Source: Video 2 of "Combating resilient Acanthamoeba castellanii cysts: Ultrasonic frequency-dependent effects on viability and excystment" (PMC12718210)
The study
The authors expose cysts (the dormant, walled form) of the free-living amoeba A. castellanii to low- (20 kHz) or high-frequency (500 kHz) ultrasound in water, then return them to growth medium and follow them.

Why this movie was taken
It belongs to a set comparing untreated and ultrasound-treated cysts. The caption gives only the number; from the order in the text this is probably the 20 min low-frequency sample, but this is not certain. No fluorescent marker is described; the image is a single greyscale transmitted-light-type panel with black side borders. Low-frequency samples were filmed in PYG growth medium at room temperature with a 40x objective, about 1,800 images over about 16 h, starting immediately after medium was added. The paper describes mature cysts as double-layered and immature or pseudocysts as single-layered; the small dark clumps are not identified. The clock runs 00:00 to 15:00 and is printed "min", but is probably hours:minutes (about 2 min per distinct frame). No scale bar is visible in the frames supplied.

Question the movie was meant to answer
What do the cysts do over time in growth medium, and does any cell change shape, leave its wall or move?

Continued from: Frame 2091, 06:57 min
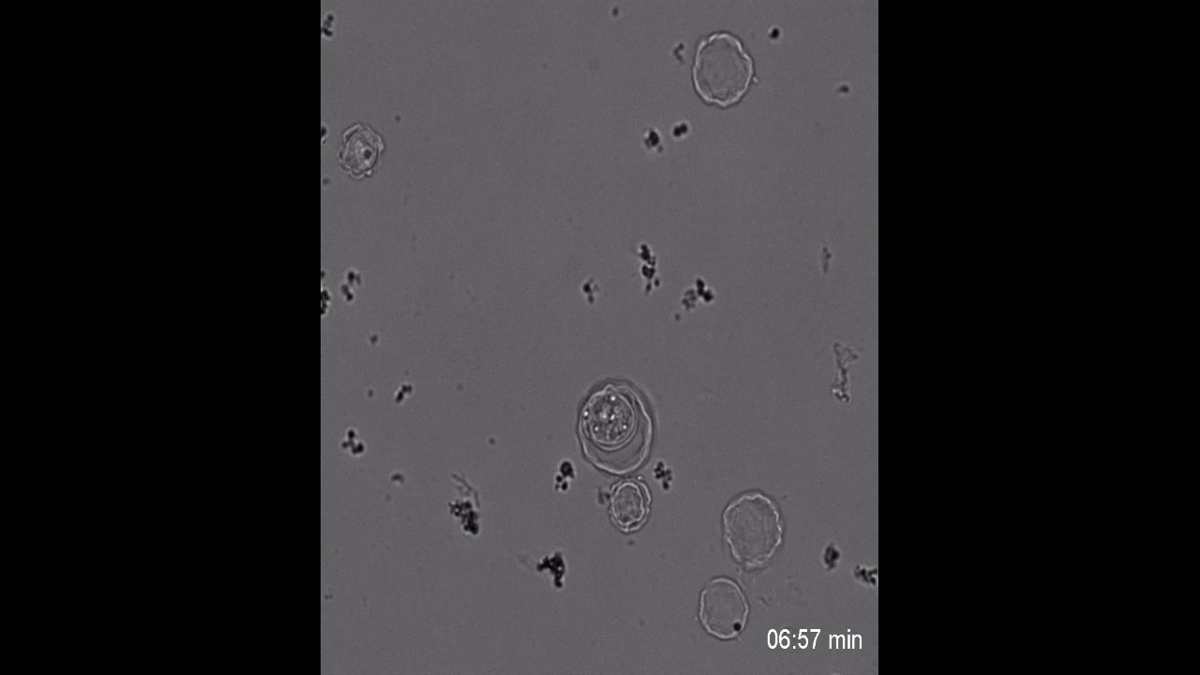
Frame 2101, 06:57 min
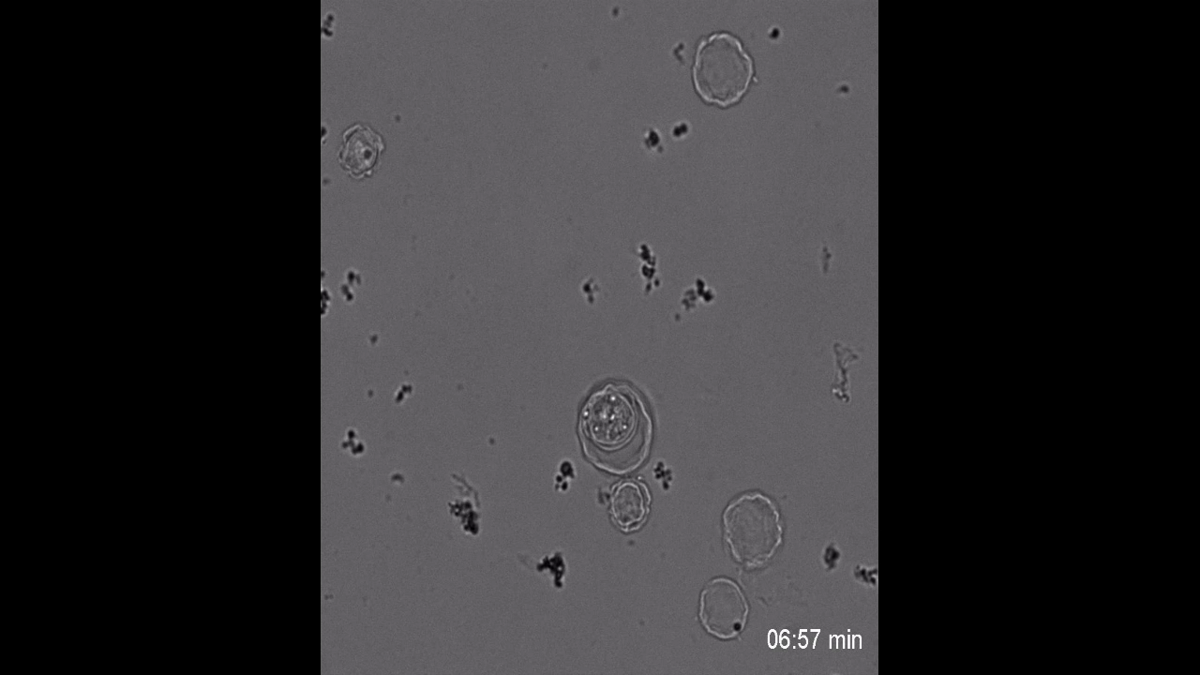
The system did not visibly change: the clock still reads 06:57, so this is effectively the same moment. The probable trophozoite near the edge keeps the same forked outline, which neither supports nor weakens the idea that it crawls, because an amoeba would need more time to reshape. The dark spot in the small angular cyst is also unchanged, so this pair of frames adds nothing to the case for a contractile vacuole made by its earlier comings and goings. The large double-walled cyst and its small neighbour stay closed with their contents in place.

The lowest pale cyst carries a compact dark body at its rim. It is not part of the cell: the same particle lay on the dish at the start, before this cyst drifted in against it. The rest of that cyst remains pale and uniform, still consistent with an emptied wall.

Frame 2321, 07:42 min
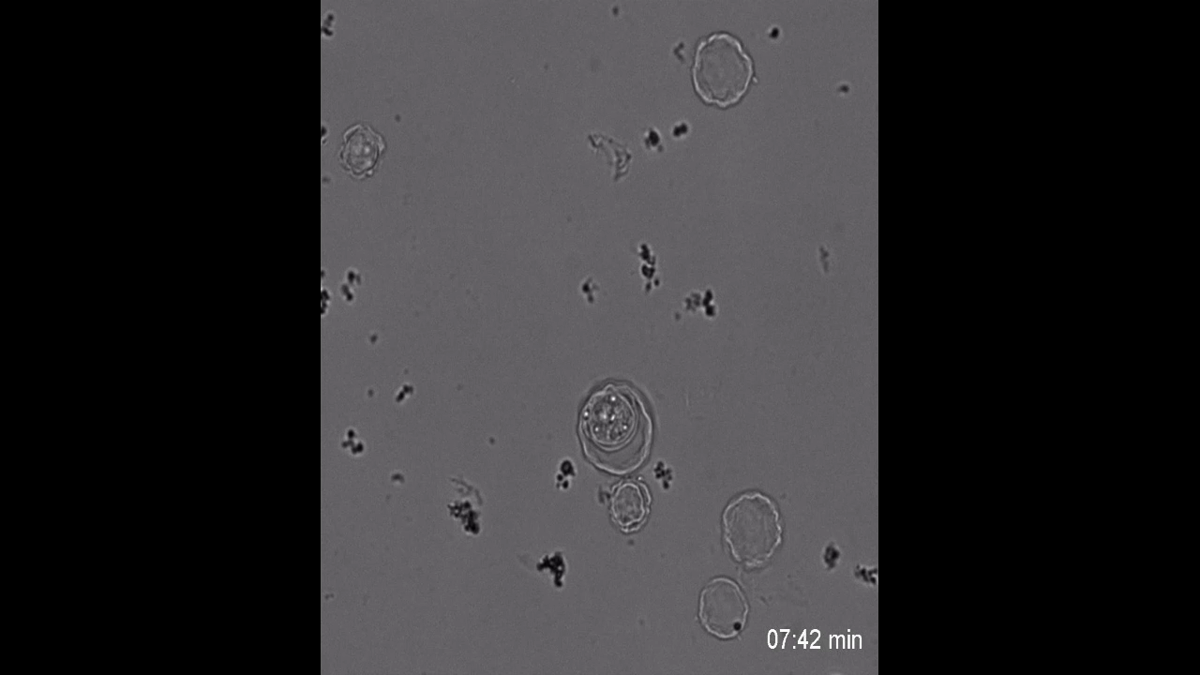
The probable trophozoite now behaves like a living, crawling amoeba. Between 06:57 and 07:42 it travels from near the edge into the upper field. It touches or nearly touches the paired dark clumps at about 07:24, lingers and turns below them, then heads up past their other side. Along the way its forked outline narrows, broadens at one end and becomes a curved, spiky body. The cysts and clumps around this path stay put, so a current or a tumbling wall fragment is an unlikely explanation. Cycles of actin-driven protrusion, adhesion and rear retraction are the probable motor. Unlike the trophozoite at 01:27, it passes the clumps without dragging them.

The visible cysts stay closed, and the large double-walled one keeps its granules and gap in place. In the small angular cyst the dark spot is still there at 07:00 and gone at 07:03, while the outline barely shifts. An emptying contractile vacuole fits, since the spot had come and gone several times before in the same still outline. No clear spot returns by 07:42, though bright patches keep shifting inside.

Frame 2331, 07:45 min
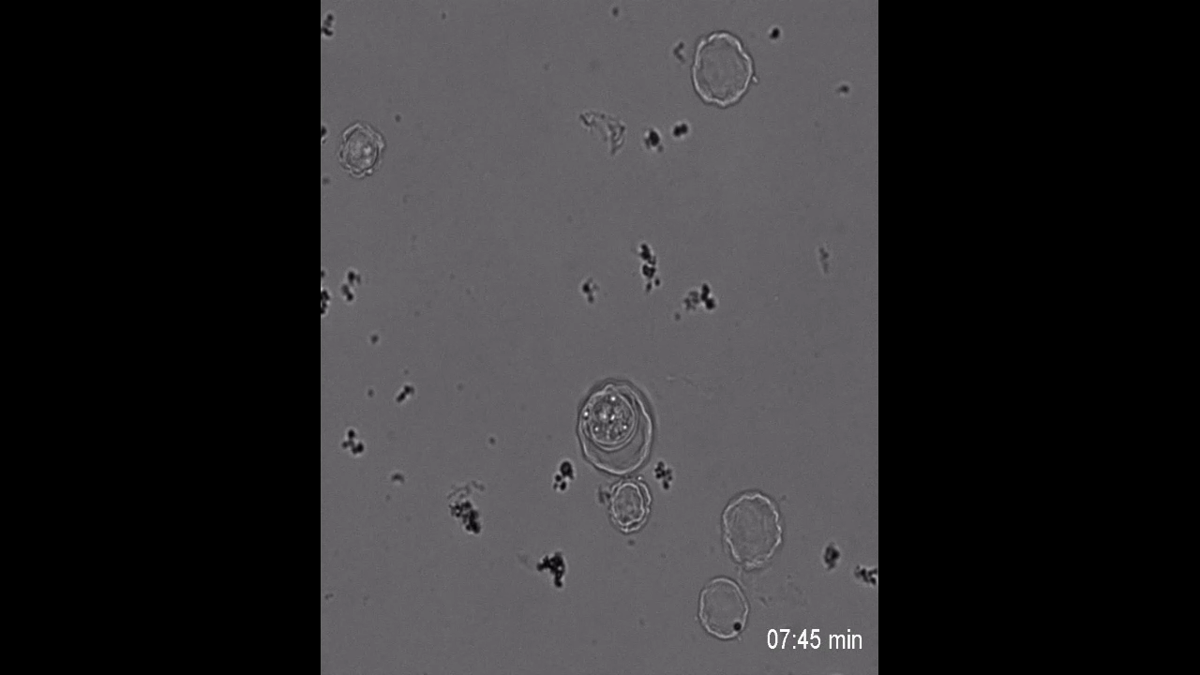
The probable trophozoite keeps crawling, moving about half its own length farther up and away from the paired dark clumps, which stay where they are. It reshapes only slightly: the same curved, spiky body travels as a unit, with its upper arm spread a little more to one side. Taken alone, such a shape-preserving shift could be drift, but the still clumps beside it and its earlier turning and reshaping favour adhesion and actin-driven traction. No granule streaming can be resolved in so thin a body.

Every visible cyst stays closed. The large double-walled cyst keeps its granules and gap in place. In the small angular cyst bright patches remain and no dark spot shows; two images cannot say whether its vacuole has paused or is between fillings. Faint strands beside the large cyst and on a lower clump change position; they are probably loose debris swaying in the medium, and nothing links them to a hatching cyst.

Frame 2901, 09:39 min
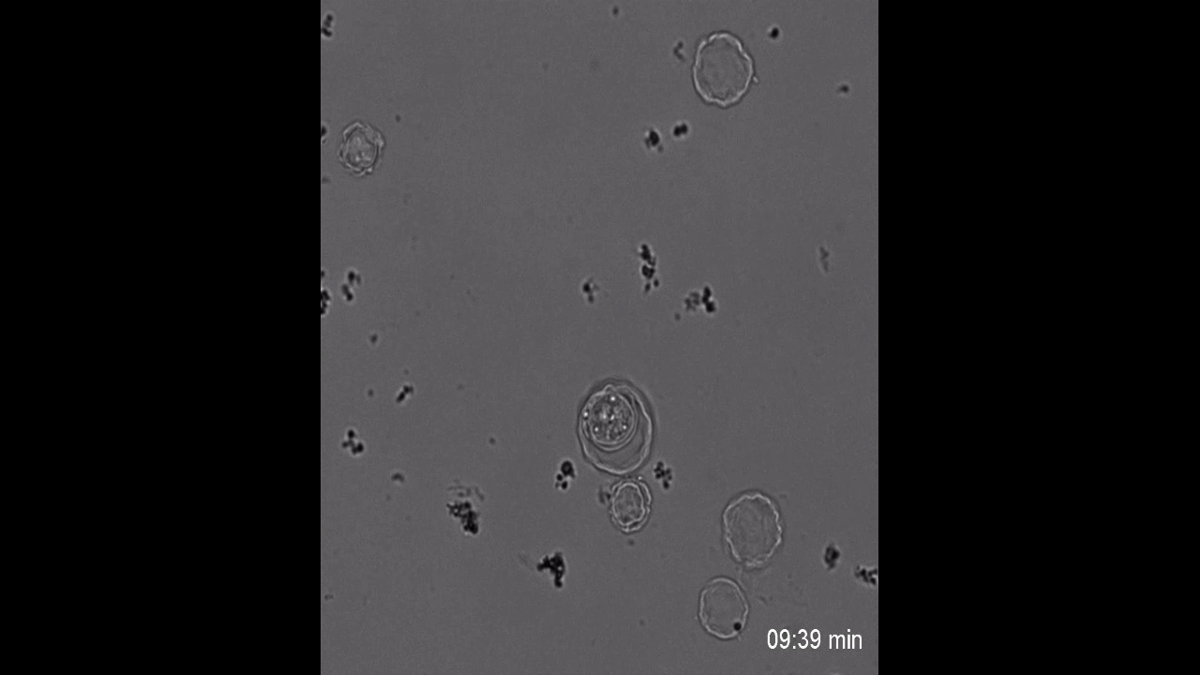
The roaming amoeba leaves and the cysts stay closed. The probable trophozoite keeps crawling up after 07:45, is at the upper edge at 07:57 and is gone by 08:00. It leaves no rounded cell behind, so it did not encyst here, and the paired dark clumps beside its path stay put, which argues against a current having swept it away.

For the rest of the interval the large double-walled cyst keeps each bright granule, its smooth inner wall and the gap beneath its cell body in place. Nearly two more clock hours without rearrangement means no sustained movement of the cytoplasm, but a quiescent living cell could look the same. Its small neighbour also stays closed, with its textured contents unchanged.

Inside the small angular cyst, bright patches keep shifting while the wall holds still, and a clear dark spot flashes up once, at 09:24, absent three clock units before and after. The fixed granules of the large cyst rule out focus drift. Its vacuole has probably slowed, or mostly lies out of focus, but the cytoplasm is still moving.

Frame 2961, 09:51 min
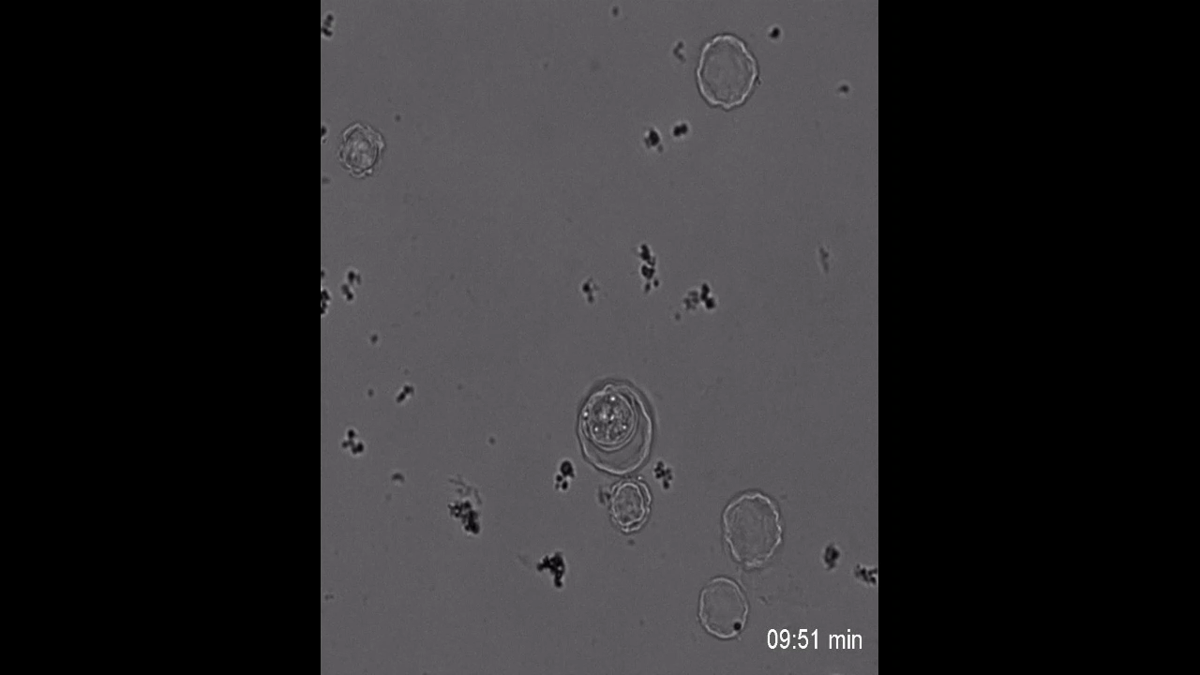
The cysts stay closed for these twelve clock units, with no trophozoite in view and no sign of waking. In the large double-walled cyst, the cell body keeps each bright granule and the gap beneath it in place. Its small neighbour also keeps its textured contents and closely spaced walls. Such stillness fits deep dormancy or death, and so short an interval cannot decide between them.

Only the uppermost pale cyst moves noticeably, creeping a small fraction of its width while the speck on its rim becomes less distinct. Nearby clumps stay put, so this shell is probably just loosely attached and rocking in a weak local flow, with no cell inside driving it. The strands on a lower clump also sway slightly, as loose debris would. In the small angular cyst no dark vacuole-like spot shows, but a bright patch changes place and fades while the wall holds still. With the granules of the large cyst unchanged, movement inside this cyst is likelier than focus drift.

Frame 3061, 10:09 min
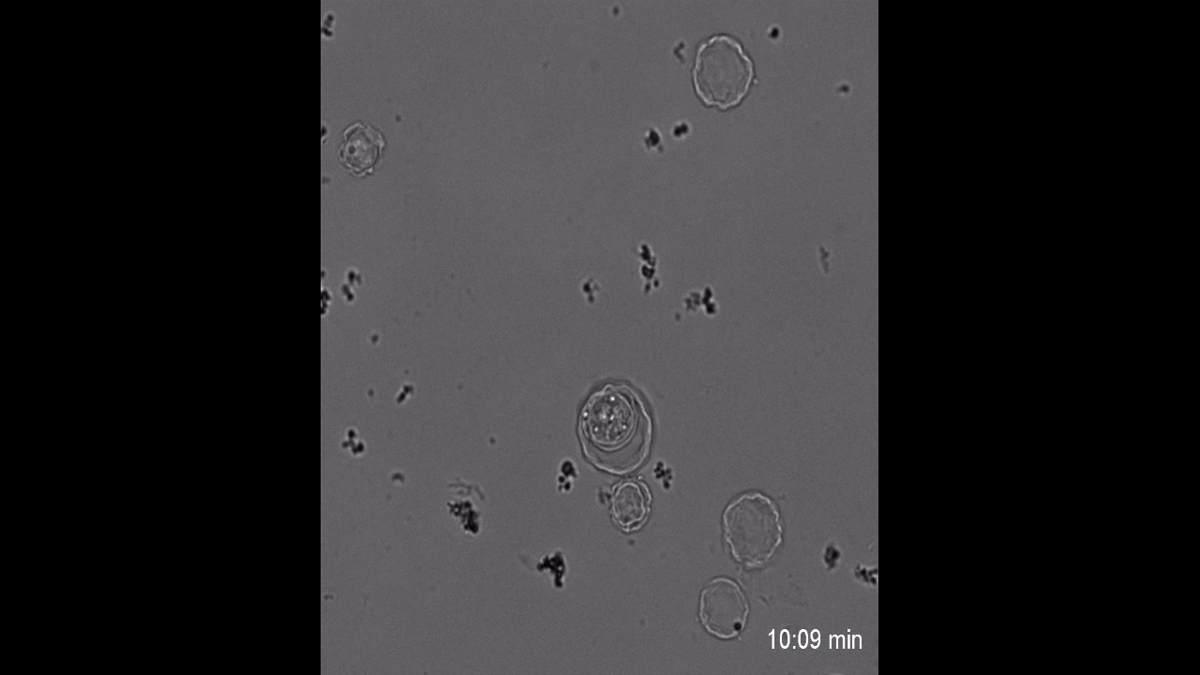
The small angular cyst is clearly the visible cyst most likely to hold a living cell. A compact dark spot is back inside it at 10:09, absent at 09:51 and 10:06, while its folded outline stays fixed, so it formed within about three clock units. A refilling contractile vacuole, pumping water out of the cell, would do this without turning the cyst, and the same thing happened many times between 00:12 and 02:51 and again around 06:57. Images this far apart would catch a faster cycle at arbitrary stages, so irregular appearances do not count against it. A mobile granule remains a weaker alternative.

The other cysts give no sign of waking. The large double-walled cyst keeps its granules and gap in place, and its small neighbour stays closed. The uppermost pale cyst shifts only slightly, and one dark clump pivots a little, both probably loosely attached and moved passively, since no trophozoite is in view.

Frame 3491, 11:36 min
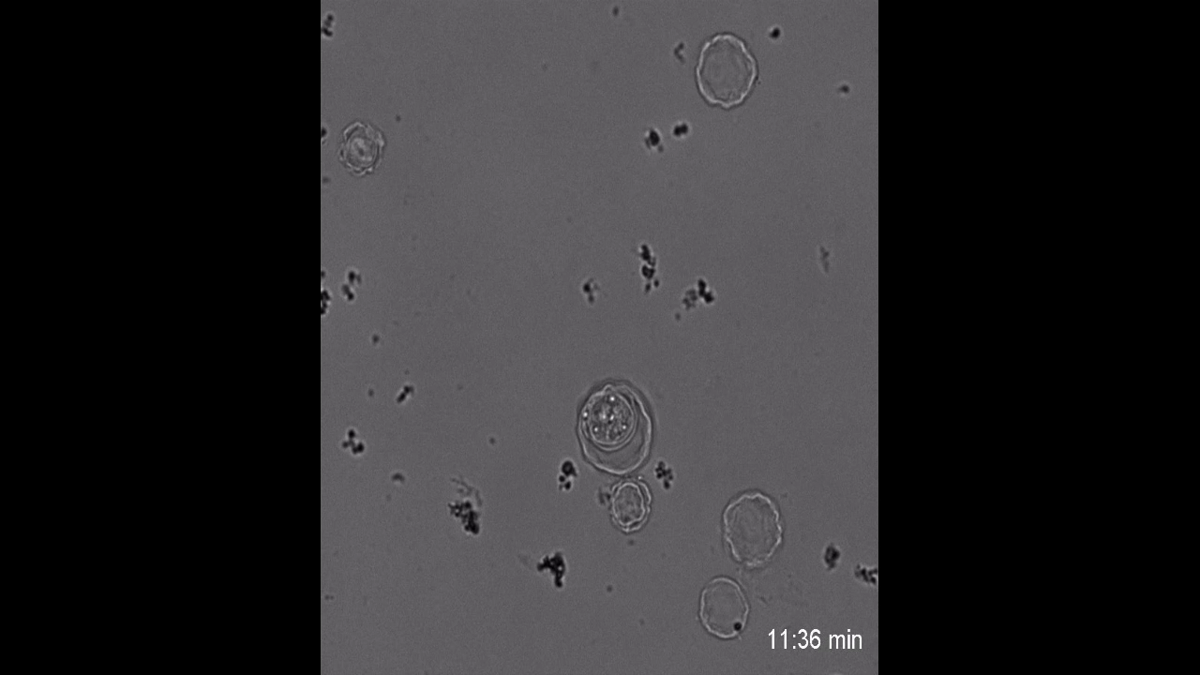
The small angular cyst is pulsing almost continuously behind its closed wall. A dark spot shows in most images of this interval but never settles: large at 10:15 and 10:21, gone at 10:27, back at 10:30, gone at 10:42, large near 11:00, gone at 11:12, large at 11:15, small by 11:30 and faint at 11:36. It also shifts place, while the folded outline hardly turns. A contractile vacuole filling and emptying is the best explanation, and it would mean a living cell regulating its water. A loose particle jostled inside a dead cyst should not keep changing size and vanishing while the granules of the nearby large cyst stay sharp and fixed, although a granule moving through focus is not fully excluded. Images three clock units apart cannot give the pumping rate.

The large double-walled cyst keeps its granules and gap in place, and its small neighbour keeps its textured contents, so neither shows waking. The uppermost pale shell shifts and turns slightly late on, and a nearby clump pivots, both probably passive because no trophozoite is in view. No wall opens.

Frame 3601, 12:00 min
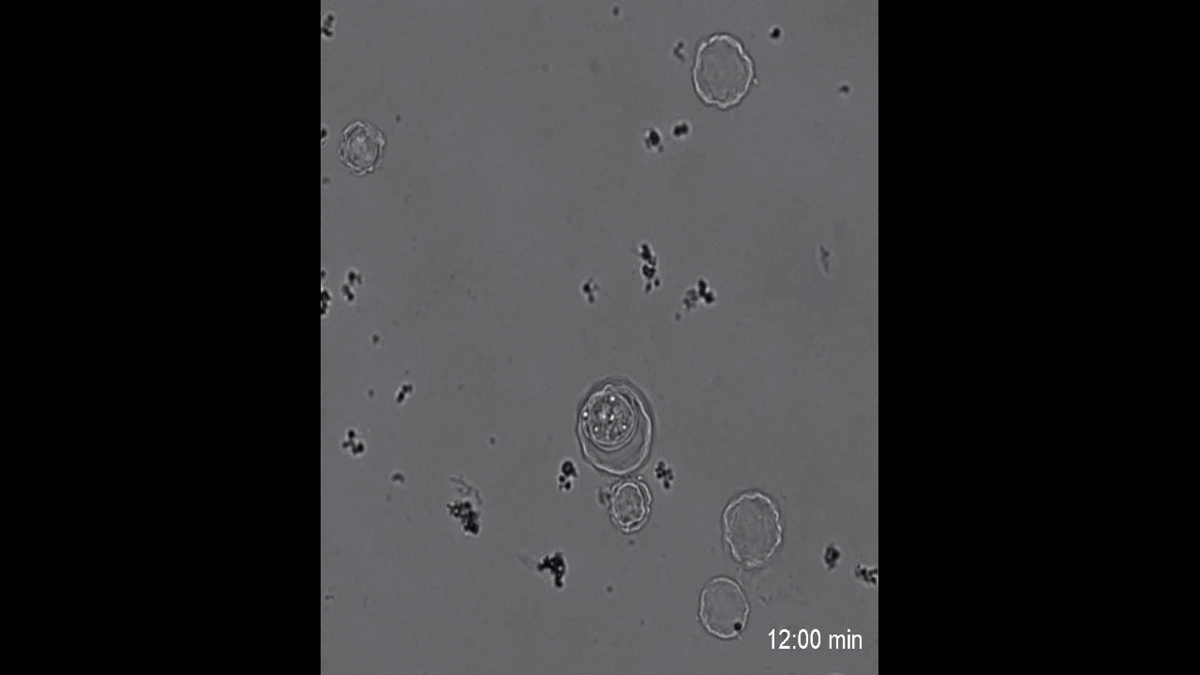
The small angular cyst keeps pulsing inside its closed wall. Its dark spot is large at 11:39 and larger at 11:42, shrinks through 11:45 and 11:48, is gone by 11:54, returns at 11:57 and is not distinct at 12:00, while the folded outline stays almost fixed. A change in size at nearly the same place fits a contractile vacuole filling and emptying better than a granule of fixed size. Images three clock units apart could miss whole cycles, so they cannot establish the rhythm. The cell has now been active for hours without opening its wall.

The large double-walled cyst keeps its bright granules and gap in place, and its small neighbour keeps its textured contents, so neither shows waking after about twelve clock hours. The uppermost pale cyst creeps slightly aside, and a speck becomes clearer on its rim, probably as the loosely attached shell turns passively; nearby clumps hold still. No wall opens and no trophozoite is in view.

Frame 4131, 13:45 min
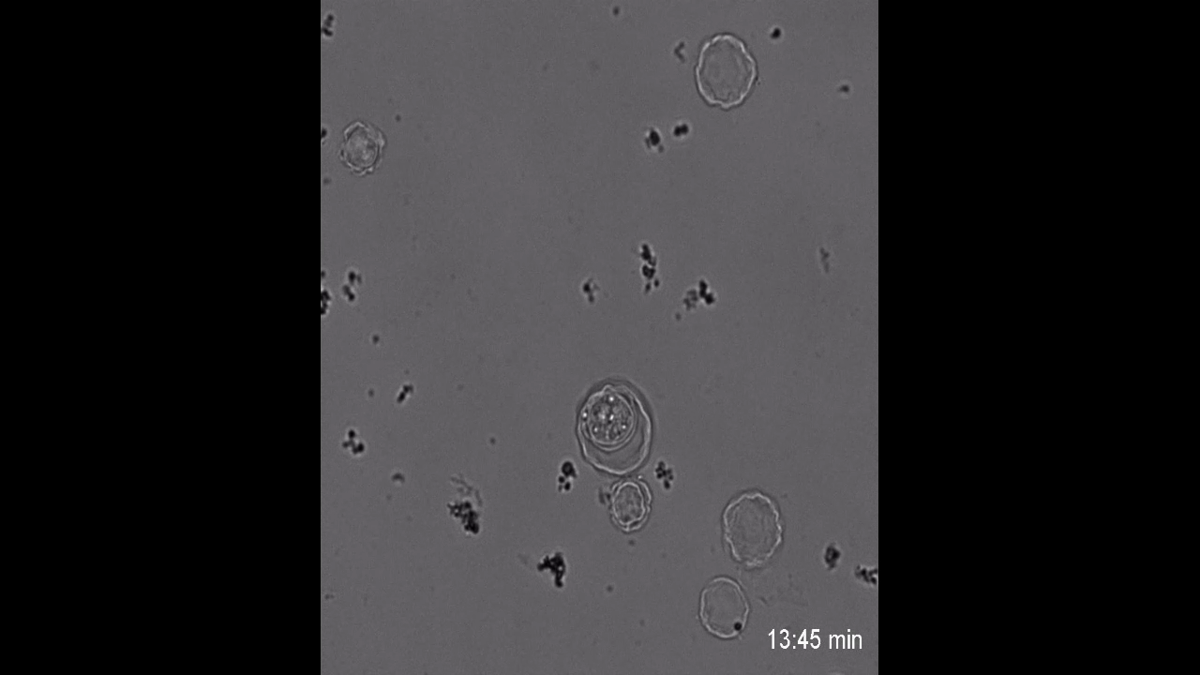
The small angular cyst rests, then starts pulsing again behind its closed wall. No clear dark spot shows from 12:00 to 12:36. One appears at 12:39, is gone or faint by 12:42 and clear through 12:45 to 12:51, then gone at 12:54 and back at 12:57; it is large at 13:12, gone at 13:24, back by 13:27, large at 13:42 and gone at 13:45. The outline stays fixed and the spot changes size as well as place, which favours a contractile vacuole over a granule wandering through focus. Alternating quiet and active spells probably reflect how much water the cell must expel, or whether the vacuole lies in focus; the movie cannot say which.

The large double-walled cyst and its small neighbour keep their contents in place, with no sign of waking. The uppermost pale shell only rocks slightly, probably passively. No wall opens and no trophozoite is in view, so nearly fourteen clock hours in medium have produced no visible excystation here. That delay is not unusual: in one study most cysts in plain PYG under ordinary air had still not excysted on day 2 (PMC12502773).

